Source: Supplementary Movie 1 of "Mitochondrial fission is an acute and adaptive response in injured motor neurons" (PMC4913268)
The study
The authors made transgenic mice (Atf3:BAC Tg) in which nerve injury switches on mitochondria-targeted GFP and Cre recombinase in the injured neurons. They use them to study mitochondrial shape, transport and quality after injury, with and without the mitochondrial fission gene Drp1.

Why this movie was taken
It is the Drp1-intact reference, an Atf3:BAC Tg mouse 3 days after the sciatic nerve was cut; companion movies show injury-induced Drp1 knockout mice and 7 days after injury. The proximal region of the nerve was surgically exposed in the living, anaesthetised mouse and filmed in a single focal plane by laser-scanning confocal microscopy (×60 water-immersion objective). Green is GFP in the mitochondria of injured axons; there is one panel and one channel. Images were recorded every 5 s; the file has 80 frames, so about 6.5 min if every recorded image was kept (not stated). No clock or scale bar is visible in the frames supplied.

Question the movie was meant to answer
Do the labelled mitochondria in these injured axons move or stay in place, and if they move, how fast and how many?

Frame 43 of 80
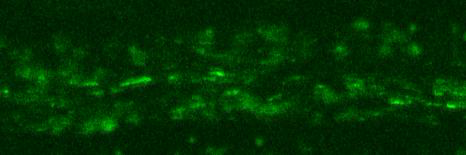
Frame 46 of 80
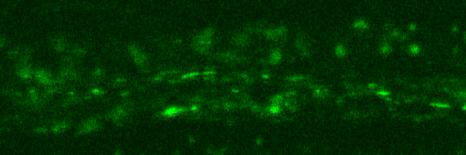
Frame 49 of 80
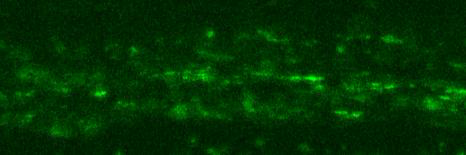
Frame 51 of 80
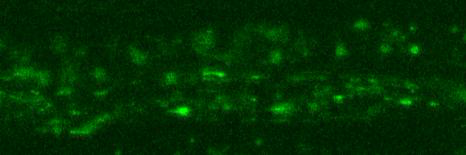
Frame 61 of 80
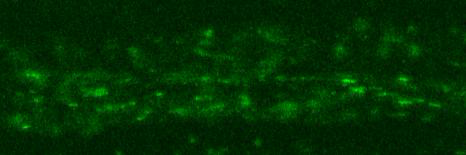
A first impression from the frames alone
One sustained run against the traffic begins beside one docked mitochondrion and ends at another. Seen: two adjoining bodies separate around frames 50-51. The right-hand one stays, while the other goes left at every recorded image for about 35 s, brightens the central cluster on arrival and is not seen beyond it. A rightward body seems to cross it. Nearly all other runs go right. Inference: the opposite motor took over, and the organelle stopped at an occupied site instead of passing it as the rightward travellers do. It could be a damaged mitochondrion returning, a reversal after contact, or a chain of swaps between neighbours.

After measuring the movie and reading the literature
One mitochondrion runs backwards to a parked cluster
In an injured mouse nerve where nearly all moving mitochondria travel one way, one was followed going the opposite way for about 50 seconds and was last seen where others are parked, but the movie cannot show that it stopped there or why.

The movie shows injured mouse sciatic axons in which moving mitochondria go almost all one way, to the right, which the paper's figures mark as anterograde. The first reader saw one body going left in the lower axon at frames 47-59, from one parked mitochondrion to another.

What failed comes first. The stop at the second site is not demonstrated. The cluster brightens by 4.9k when the body arrives, but one in ten ordinary frame changes is as large, and the lasting gain is no bigger than 23% of comparable steps. The brightest frames, 59-60, also include a rightward body. A body may leave leftward at 67-70, but that path is no better than chance. Rightward bodies could not be shown statistically to pass the cluster either, so the contrast between directions has no measured support.

What holds is the run itself: 1 leftward run in 1 axon. Its peak goes from x=433 at frame 48 to 291 at frame 58, about 16 px per image after frame 50, with field shift under 2 px either way. Against shuffled frames p is about 0.01, and it is the only leftward line in that axon, against eight rightward. It nearly stalls before frames 53-54, and at 55 it overlaps a slow rightward body, so continuous identity is inferred.

The start is better read as a crossing than as a birth beside a docked organelle. At 45-46 one body sits at the right edge while another approaches; at 47 they look like one long body; at 48 one is at the spot and one at the edge. A reversal of the rightward body remains possible, since frame 49 is out of focus and the earlier stretch is not significant.

By eye, leftward runs also occur in two of three companion movies, both Drp1 knockout, but none of the three passes the detector's null. Neither ends at a visibly occupied site.

The paper plots anterograde speed and counts without direction (Fig 5, S6), and I found no mention of retrograde runs. The behaviour is known: in zebrafish axons both directions of mitochondria linger where stationary ones lie, retrograde movement being no more hindered, and retrograde mitochondria run in mouse nerve.

Conclusion: a genuine single counter-run, probably retrograde, last resolved at an occupied site. Its motor, damage and reason for stopping are untested. Faster imaging of a photoconverted mitochondrion with stated orientation would decide.

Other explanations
A. Reversal of the rightward body (428, 440, 449 at frames 45-47) giving 433 at 48 (about 25%; this concerns the start only and can hold together with a retrograde run). For: it slows, and contact with the other body or the spot is possible. Against: the long two-lobed body at 47 and a body still at the edge at 48 fit two bodies crossing (inference).
B. Path stitched from different organelles (about 15-20%). For: 5 s sampling; focus jump at 49; near-stall before 53-54 then a 25 px step; at frame 55 x=349 coincides with a slow rightward body (339-344 at 51-54, 353 at 57). Against: ordered positions in nine images, smooth y, gradual brightness 4.6 to 3.5, p about 0.01.
C. Two overlapping axons: not excluded. y follows one traced axon smoothly, but one focal plane cannot prove it.
D. Drift, duplicated frames or saturation: rejected; field shift under 2 px either way, no identical successive frames, at most 25 saturated pixels per frame.
E. Damaged mitochondrion returning, or one carried in an autophagosome: cannot be tested; there is no potential dye or LC3 channel.

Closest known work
Nearest: PMC6579510 (opened), orbital tracking of mitochondria in zebrafish sensory axons in vivo. Same: retrograde as well as anterograde runs, and time spent stationary rises on track occupied by stationary mitochondria in both directions (retrograde 40% to 58%, anterograde 34% to 58%). It argues retrograde movement may be less sensitive to obstacles, against the reader's idea. Differs: fish, millisecond sampling, n=16 trajectories. Left as new here: only the setting, one run in one injured mouse axon at 3 d.
PMC3876979 (opened): mouse saphenous nerve in vivo; anterograde and retrograde mitochondria, with no membrane-potential difference between directions. Differs: not cut; no stop at an occupied site in the passages read.
PMC4865487 (opened): cultured hippocampal axons; mitochondria reverse, pause, or fuse with stationary ones and split. Differs: culture.
PMC7896009 (opened): retrograde mitochondrial transport in zebrafish; the link between low potential and retrograde movement is called somewhat controversial.
PMC4705540 and PMC11134632 (abstracts only): fusion and fission of moving and stationary axonal mitochondria; mostly retrograde autophagic vesicles in rat optic nerve.

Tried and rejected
A free-step path search and a clipped line detector saturated, finding as much in shuffled as in real frames; not used. The band-passed detector is used, with the many rightward lines as positive control. Second leftward run at 67-70: not above null. Arrival brightening, lasting gain and rightward pass-through at the cluster: none above ordinary variation; the pass-through test also missed the body that by eye crosses at 59-61, so its negative is weak. No micrometre speed is given, as the movie has no scale and the 5B bar could not be tied to it.

